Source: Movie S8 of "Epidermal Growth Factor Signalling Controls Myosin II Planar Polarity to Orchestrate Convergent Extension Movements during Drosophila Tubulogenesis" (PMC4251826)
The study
The authors film the Malpighian (renal) tubules, single-layered epithelial tubes, in living Drosophila embryos. They track individual cells and alter EGF receptor signalling or Myosin II to test their roles in tubule shape.

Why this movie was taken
It is one of the altered-signalling conditions. The ctB-Gal4 driver expresses a constitutively active EGF receptor (EGFRact) throughout the tubule, together with a red nuclear marker (StingerRed, shown in white). Left: fluorescent nuclei of an anterior Malpighian tubule, scale bar 10 µm. Right: 4-D reconstruction of the distal region of the same tubule, made by manual tracking; each sphere is the position of one nucleus. 38 cells are shown, coloured by circumferential row; colours are labels, not signal levels. The small marks on some spheres are not explained. Anterior is left, dorsal up. Confocal z-stacks were taken every 45 s; the printed clock (min:s) runs from 35:15 to 241:30.

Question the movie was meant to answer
How do the tubule's shape and the relative positions of its distal cells change over time when the EGF receptor is active in all tubule cells?

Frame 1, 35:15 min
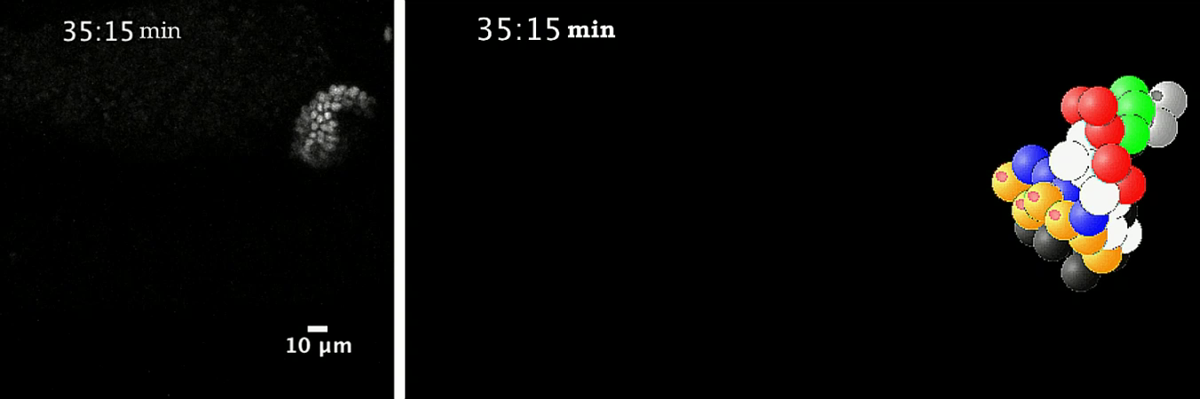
The Malpighian tubule is a single-layered epithelial tube that grows out of the embryonic hindgut and later works as the fly's kidney. From other work, the tip cell lineage at its distal end secretes the EGF ligand Spitz, which promotes division (PMC3898071) and is thought later to give neighbouring cells a directional cue. Those cells are proposed to concentrate pulses of Myosin II on their proximal side and intercalate around the circumference, so a short, wide tube becomes long and thin without further division. Here every tubule cell carries an always-active EGF receptor, so signalling no longer depends on distance from the tip. The experiment asks whether cells need a graded, local signal to know which way to rearrange, or just enough signalling.

At 35 min the tubule is still short, stout and hooked, with several nuclei packed side by side across its visible face, as expected before extensive intercalation. In normal anterior tubules the bend leads forward and the distal tip trails posteriorly (PMC3898071), so the posterior, dorsal end of the tracked group is probably its distal end and the broad anterior part lies at the bend. The tracked cells form successive circumferential rows, most holding several neighbours, with little mixing. If intercalation works, cells from different rows should slot between one another, lengthening and narrowing the group. If directional information is lost, the rows should stay broad and bunched. One frame cannot yet distinguish these outcomes.

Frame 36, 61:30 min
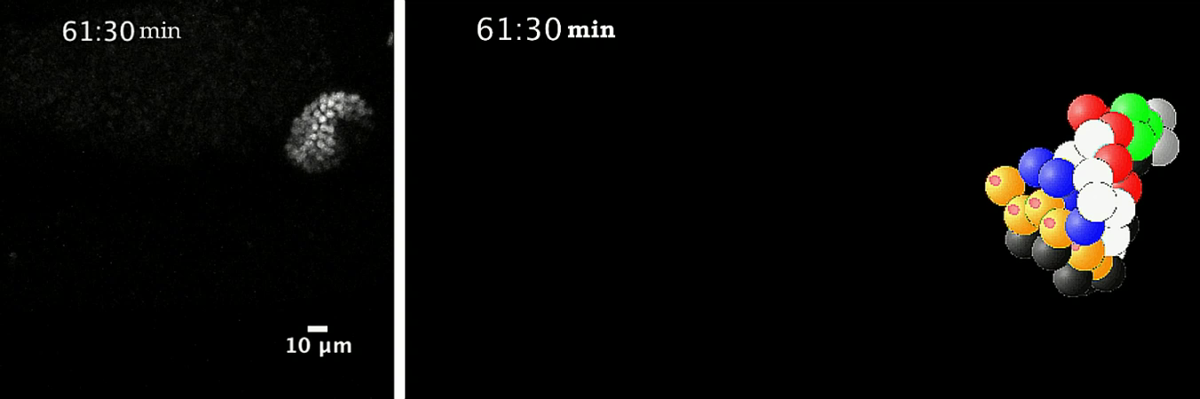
The tubule barely changes shape over these 26 minutes. It stays short, stout and hooked, several nuclei still lie side by side across it, and the tracked group gains no clear length along the axis. The rows keep their order, and neighbours mostly keep their neighbours.

The main movement is local: around 40-44 min, several cells of one middle row become exposed on the near face, where cells of the next row had partly covered them. Individual cells in other rows also shift forward and back in depth, some reversibly. This could be cells jostling or the tube rolling slightly, and does not show cells wedging between rows.

Uniform EGF receptor activity has therefore not produced visible convergence and extension so far. Cells may be contractile but pulling without a shared direction, though Myosin II is not imaged. Alternatively, intercalation may simply not have started, so this interval alone cannot show a failure.

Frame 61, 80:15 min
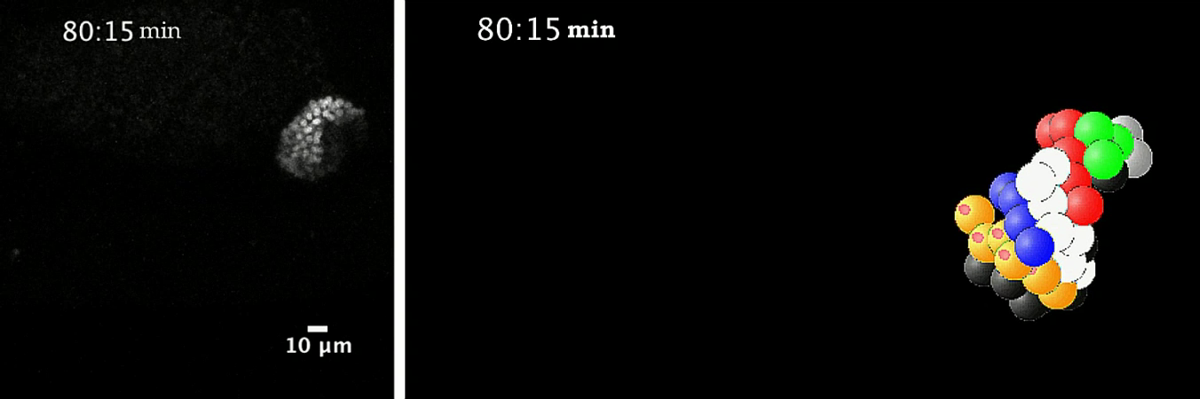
Over this interval the distal tubule is carried along as a unit rather than remodelled. It holds its place until about 71 min, then all the tracked rows drift anteriorly and ventrally together, by several micrometres. Because the rows travel at similar speeds, their span along the tubule scarcely grows. This looks like the whole organ being repositioned, perhaps pulled by the growing hindgut and surrounding tissues or advancing itself; the movie does not show which.

Within the group, more cells of several rows turn onto the near face, most clearly in the rows toward the dorsal end, which fits a slight roll of the tube. In the middle, neighbouring cells swap which lies in front, then swap back. The rows stay in sequence and several cells wide, so there is still no lasting intercalation.

Active EGF receptor in every cell thus permits movement and jostling, but 45 min of tracking shows no clear convergent extension. A late start remains possible.

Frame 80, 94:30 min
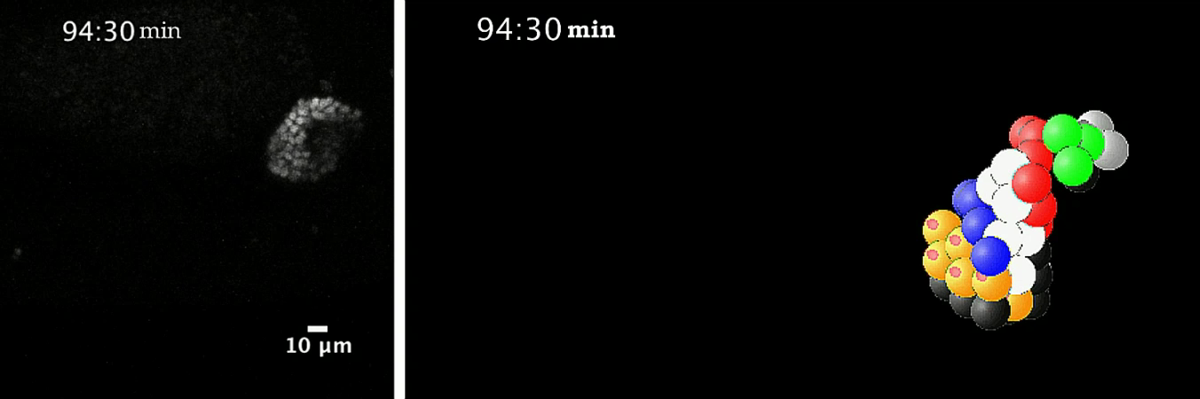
The tubule keeps moving anteriorly at a steady pace, about 6 µm in 14 min, and its tracked region begins to stretch slightly. The ventral rows also shift ventrally while the dorsal rows stay at nearly the same level, so the group spans roughly a tenth more. The rows remain in sequence and several cells wide, so this could be early extension, but also uneven pulling or a change in the tube's tilt.

Cells of one dorsal row come in front of the adjoining middle row from about 85 min and stay there. Near the ventral end, the marked cells spread into a compact patch on the near face. As other cells come into view on the posterior side, slight twisting is a simpler explanation than cells wedging between rows. One middle-row cell goes behind its neighbours and then re-emerges, again showing reversible jostling.

Uniform receptor activation therefore still leaves the tube broad; sustained narrowing would be needed to argue for ordered intercalation.

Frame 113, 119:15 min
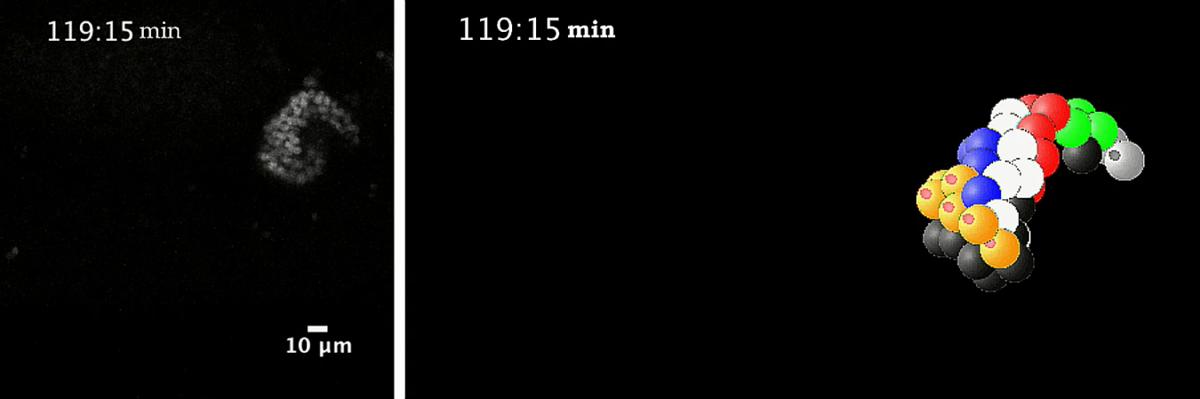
The tubule now bends more sharply, while its anterior advance nearly stops. Ventral tracked rows shift dorsally, mainly after about 102 min, as the posterior rows move slightly posteriorly and ventrally. The group's two ends come closer, so the extra spread in my last note does not continue as straight extension. The whole tubule's ventral edge hardly moves, so untracked cells probably follow the tracked ones around the bend.

On the near face, cells of the more dorsal rows slide toward the outer curve and neighbours emerge behind them. This coordinated turnover fits rolling of the tube better than independent intercalation. The marked cells change from a compact patch into an oblique band, and several rows still overlap in sequence.

Bending and rolling thus proceed under uniform receptor activation, perhaps driven by neighbouring tissues or tube growth, but sustained narrowing is still not evident.

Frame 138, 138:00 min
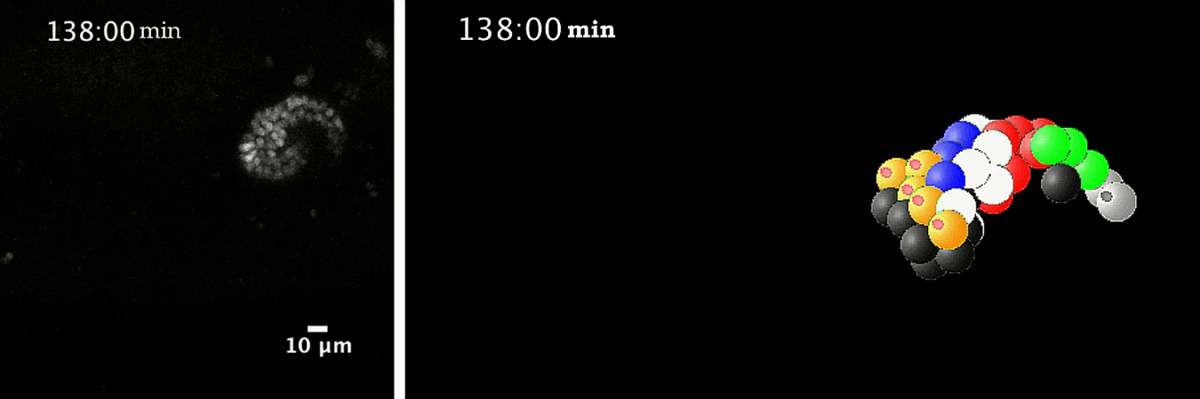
The tubule resumes its anterior advance while its bend rotates and flattens, and the arm behind the bend starts to lengthen and thin. The anterior bulge moves forward by about 10 µm, but the tracked posterior end hardly advances and instead swings about 8 µm ventrally, mainly after about 128 min. The tracked group therefore spans roughly 15% more along the body axis and a similar proportion less dorsoventrally. Much of this is reorientation, but following the rows around the curve still gives nearly a tenth more length, most of it in the arm, whose rows draw apart by about 5-6 µm.

The arm's cells become a slender chain, and the tubule there narrows from about 13 to 10 µm in view. Modest local convergence would do this; so would pulling. The middle and anterior rows remain several cells wide and in sequence. Cells of the most ventral row come partly in front of their neighbours from about 132 min, consistent with continued rolling. One middle-row cell is covered and re-exposed within a few minutes, again reversible.

Cells with uniformly active receptor can evidently move with the tissue, and those nearest the distal end may rearrange. Coordinated intercalation across the group is not evident, probably because directional information is disturbed, though these nuclei cannot show Myosin polarity.

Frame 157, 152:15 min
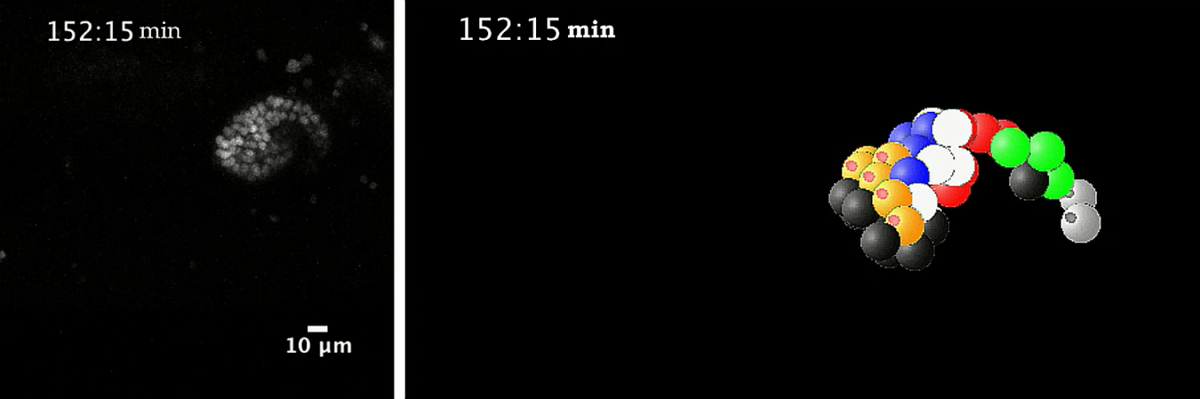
The tubule now travels anteriorly largely as a unit, about 12 µm in 14 min at its bulge, while its leading part stays hooked and broad. The bulge advances steadily. The tracked posterior end first swings about 4 µm ventrally and lags, until about 144 min, then stops sinking and catches up. The tracked group gains almost no span along the body axis.

In the posterior arm, however, two cells of one row that overlapped in view move apart along the curve and the arm lengthens by about 3 µm. This could be residual intercalation or stretching; a separation in depth turned into view as the tube rolls would look similar. Farther anteriorly, cells of a middle row trade places in depth, and one is partly covered before re-emerging at about 150 min; the row order survives there.

Cells with uniformly active receptor thus remain motile or are carried along, but anterior displacement is not accompanied by convergence of the broad part. Probably they lack a shared orientation for their contractions, or the surrounding tissues provide most of the movement.

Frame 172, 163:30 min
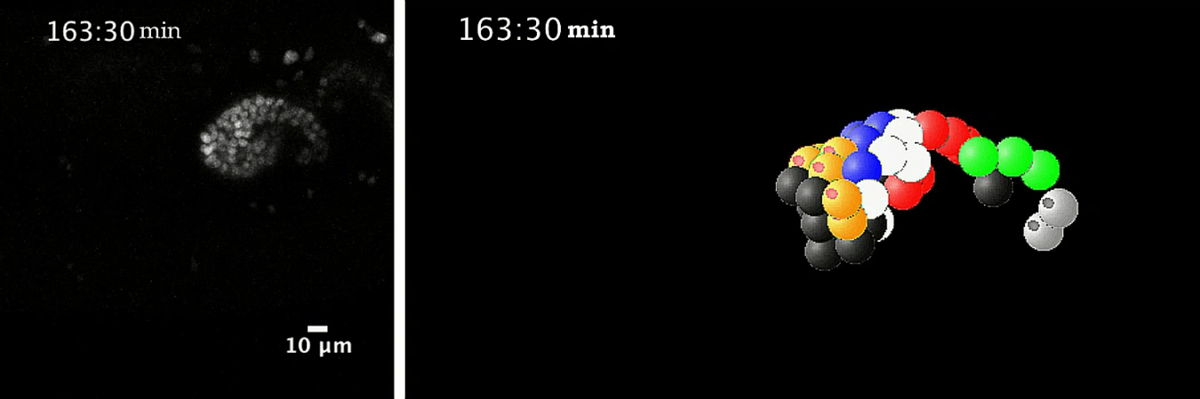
The tubule now stretches modestly as its anterior bulge advances faster than its posterior arm, while the broad part does not narrow. The bulge moves forward by about 7-8 µm while the posterior end lags, mostly between 156 and 160 min, so the tracked group spans roughly a tenth more along the body axis. Unlike the earlier reorientation, its dorsoventral extent stays the same and its length around the curve rises by a tenth too.

Much of the added length lies in the slender posterior part: cells of the row next to the arm become exposed in a line, arm cells straighten from a staggered group into a file, and a gap opens before the last two cells by about 160 min. The labelled tubule is continuous across that gap, so untracked cells fill it, and its distal end curls ventrally and inward there.

The anterior rows stay crowded and in sequence. One cell of the most anterior row slips behind its neighbour at about 158 min and stays there, which fits rolling or local rearrangement.

Elongation is thus local and could reflect pulling or some residual intercalation; uniform receptor activity has not produced convergence in the broad end.

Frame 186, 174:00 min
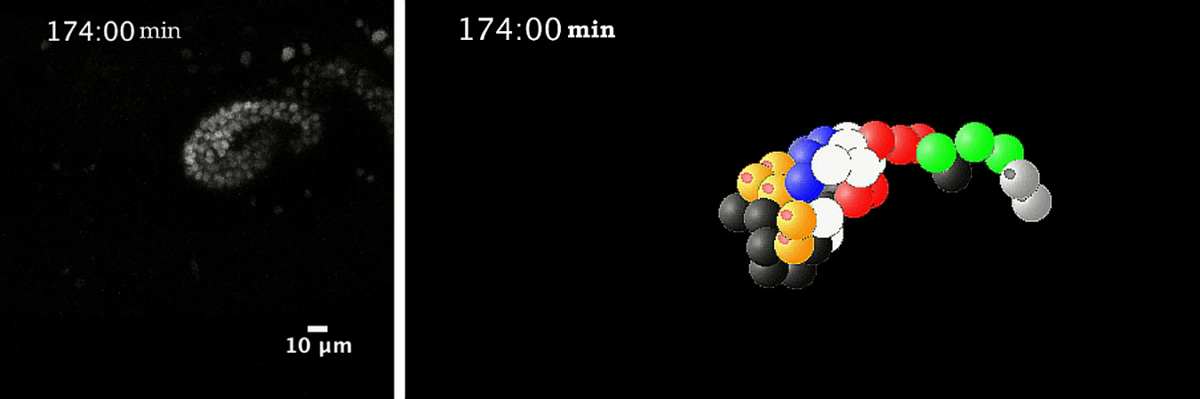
The tubule straightens and tilts as its anterior bulge continues forward, gaining span and some true length without clearly narrowing at the bend. The bulge advances about 9 µm, again roughly twice as far as the tracked posterior end, and also dips ventrally. The last two tracked cells swing dorsally, and by about 167 min they meet the row they had separated from. The tracked group spans about a tenth more along the body axis, partly because the arc opens out, but its length followed through the rows also rises by about a twentieth. The earlier gap was therefore transient, while the lengthening persists. Beyond the tracked cells, the distal end of the tubule is still curled ventrally.

In the broad end, a marked cell covers its neighbour at about 167 min and withdraws within two minutes, another reversible exchange. A small opening on the near face exposes deeper cells, but the rows stay in sequence and several cells wide.

Cells with uniformly active receptor thus still jostle, probably without the shared polarity needed to turn those movements into convergence at the bend. Straightening could come from pulling by neighbouring tissue or from forces within the tubule.

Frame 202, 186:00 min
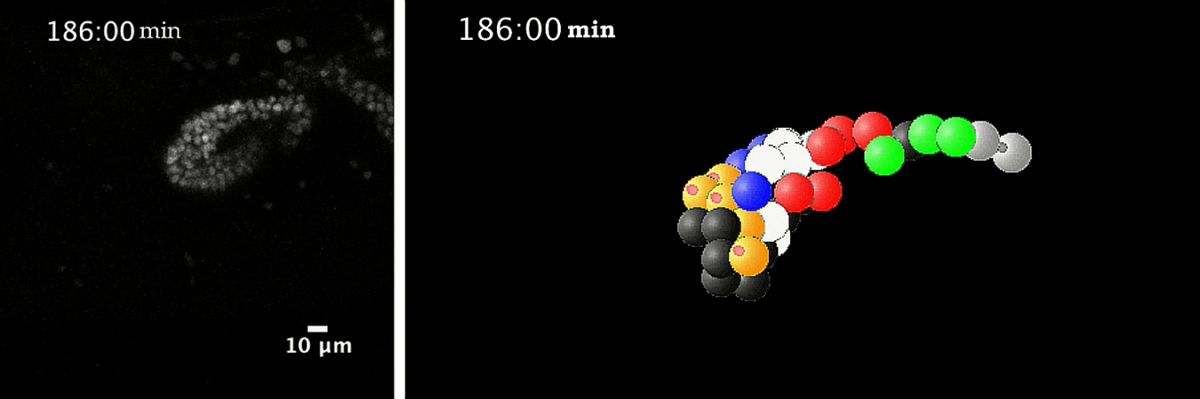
The tubule keeps unfolding its posterior bend while the broad end travels anteriorly, and cells of one row push through the next on the near face. The anterior bulge advances by roughly 9 µm. The tracked posterior end stays put until about 180 min, then follows at a similar pace. Its last two cells swing dorsally, bringing the slender arm almost into a straight line. The group spans less than a tenth more along the body axis, partly from this opening of the arc and partly from a few per cent more length along the rows.

On the inner side of the bend, two cells of the row at the arm's base come forward between the dorsal and ventral cells of the adjoining row. The front one closes from about 3 µm to 1 µm from the row beyond, mostly after 181 min. This could be wedging between rows, although rolling of the inner face toward the viewer would look similar. Farther along the arm, a cell on the ventral side rises behind its neighbours into the gap between two rows by 186 min. In the broad end, a marked cell is covered by about 176 min and re-emerges by 186 min, and cells stay crowded.

Cells with uniformly active receptor therefore exchange positions locally without convergence of the broad end, probably for want of a shared orientation.

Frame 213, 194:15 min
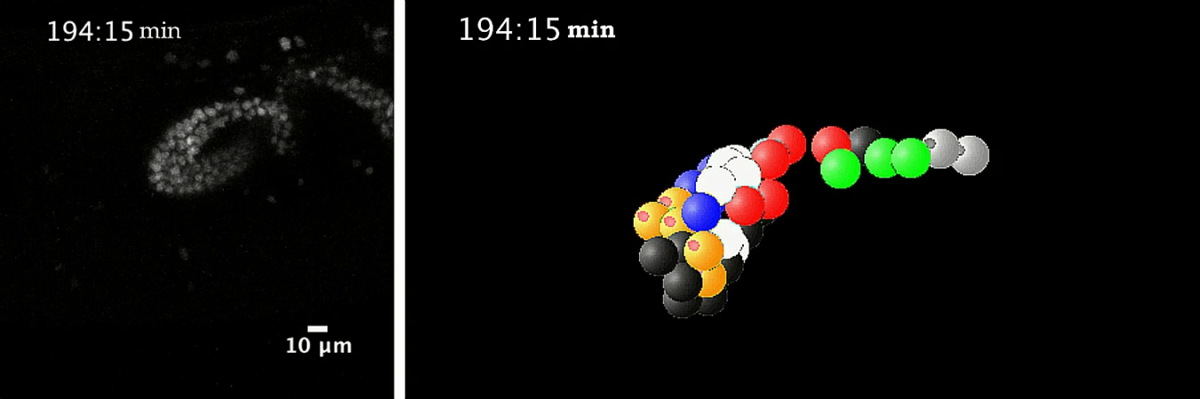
The tubule now advances as a unit, moving about 8 µm anteriorly in 8 min and faster after about 190 min. The tracked posterior end keeps pace with the anterior bulge, so the group spans almost the same length along the body axis. The broad end also dips about 3 µm ventrally. Unfolding of the tracked arc has thus largely given way to transport, whether by neighbouring tissue or by the tubule itself. Beyond the tracked cells, the distal end of the tubule loses its inward curl and comes to hang ventrally.

At the base of the arm, two cells of one row gradually move about 2 µm apart, and the more posterior one comes to lie beside a cell of the next row. The cell that had risen behind the arm emerges on its dorsal side by about 189 min and stays there. Rolling of the arm or true intercalation could each do this. In the broad end, two marked cells of one row swap which lies in front between about 193 and 194 min, as an adjoining cell slips behind them. This is abrupt after minutes of stability; it could be rapid jostling or a correction in the manual tracking.

The broad end remains crowded, so cells with uniformly active receptor still show no convergence there.

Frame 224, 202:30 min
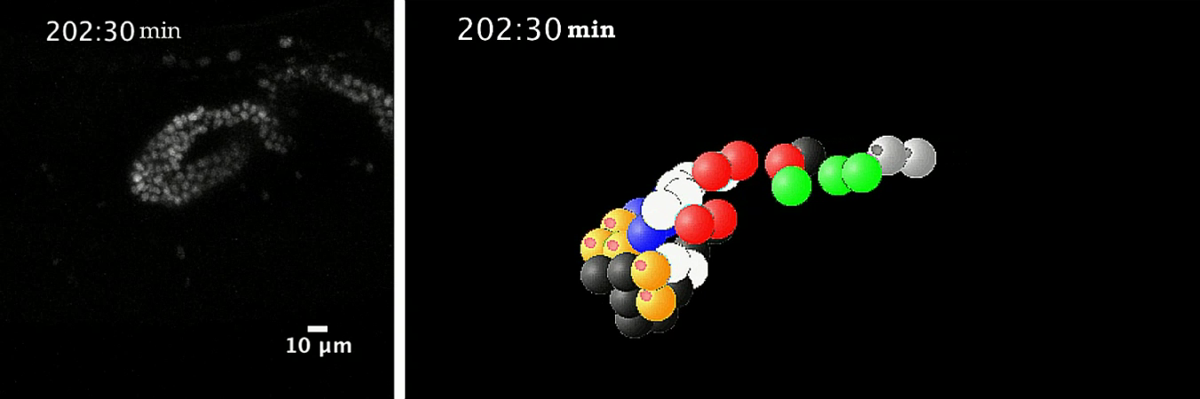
The tubule keeps travelling anteriorly as a unit, about 9 µm in 8 min, at a steady pace. The tracked posterior end keeps up with the anterior bulge, so the group gains no length along the body axis. The broad end also sinks about 3-4 µm ventrally while the posterior tracked cells hardly drop, so the tubule tilts as it advances. Pulling by surrounding tissue or active migration could each do this. The untracked distal end, which hung ventrally, starts to swing out posteriorly, perhaps trailing as the tubule is drawn forward.

In the broad end, a ventral marked cell comes in front of its neighbour by about 196 min and stays there, and a middle-row cell partly covers an adjoining cell by 202 min. Two cells of the middle row's ventral part become more exposed. Cells of the arm-base row still lie between the dorsal and ventral parts of that middle row and now touch the row beyond. The contact lasts, so it is more than reversible jostling, but depth changes and rolling still prevent a firm reading as intercalation.

Sustained movement under uniform receptor activity thus proceeds here without further elongation or clear narrowing, so transport and convergence can be separated in time.

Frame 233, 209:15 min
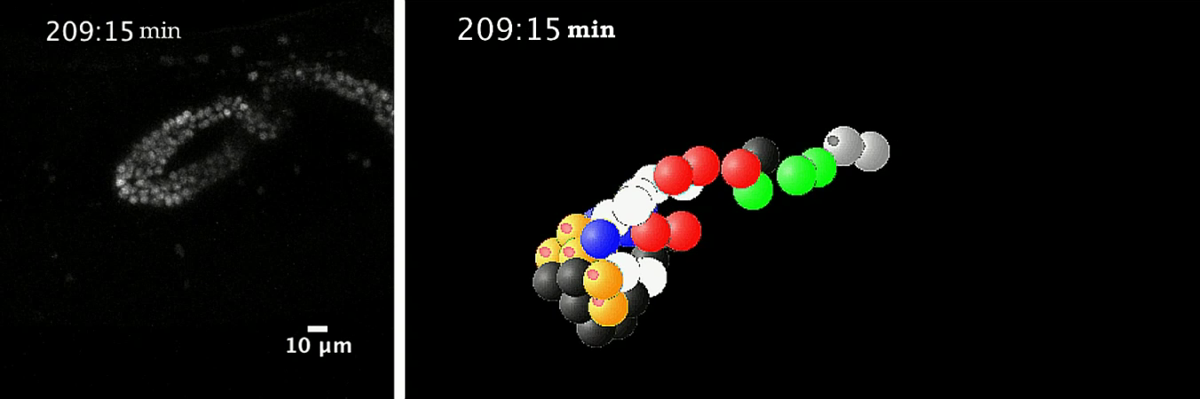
The tubule keeps moving anteriorly at much the same pace, about 8-9 µm in 7 min, and becomes more tilted without narrowing clearly. The tracked posterior end travels as far as the broad end, so the group again gains no length along the body axis. The broad end dips by 1-2 µm while the posterior tracked cells rise slightly, swinging the tubule into a more oblique line.

Inside the group, movement is slightly uneven. Cells midway along the arm lag by about 1 µm, so the dorsal part of the row beyond the arm's base is drawn out from a clump into a more oblique file while the cells behind bunch together. This small stretch and compression cancel out, as expected if tissue is tugged or dragged unevenly, although cells filing out within one row could also be slow local convergence.

A middle-row cell comes in front of its neighbour at about 207 min, drops back within a minute, then is in front again by 209 min. That is probably jostling or small depth shifts. The cells of the arm-base row keep their place between two parts of the next row. Cells with uniformly active receptor still show movement without sustained convergence of the broad end.

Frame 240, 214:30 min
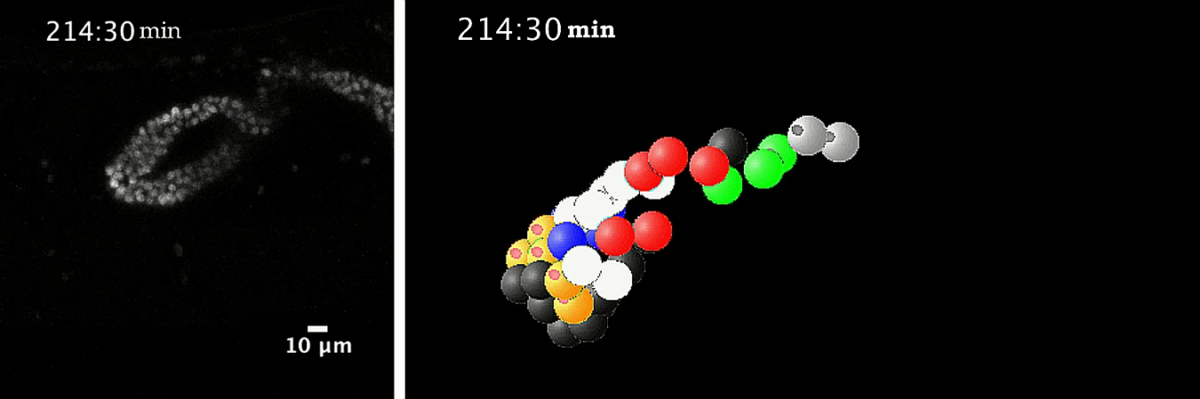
The tubule continues anteriorly at about 1 µm per minute, roughly 5 µm here, still without narrowing clearly. Both ends of the tracked group travel nearly equally, so there is no meaningful gain in length along the body axis. The broad end stays level while the posterior tip rises 1-2 µm, continuing the tilt of the tubule.

In the ventral part of the broad end, a middle-row cell comes in front of the adjoining marked cell at about 213 min and stays there, shifting only about 1 µm dorsally relative to it. That fits movement in depth or rolling better than wedging between rows. Nearby, another middle-row cell covers its neighbour at about 212 min but is behind it again by 214 min. Cells within two rows also separate by about 1 µm, probably through slight stretching or turning.

Cells with uniformly active receptor thus still shift locally without their movements adding up to convergence, as expected if they lack a shared orientation. Myosin polarity remains untested here.

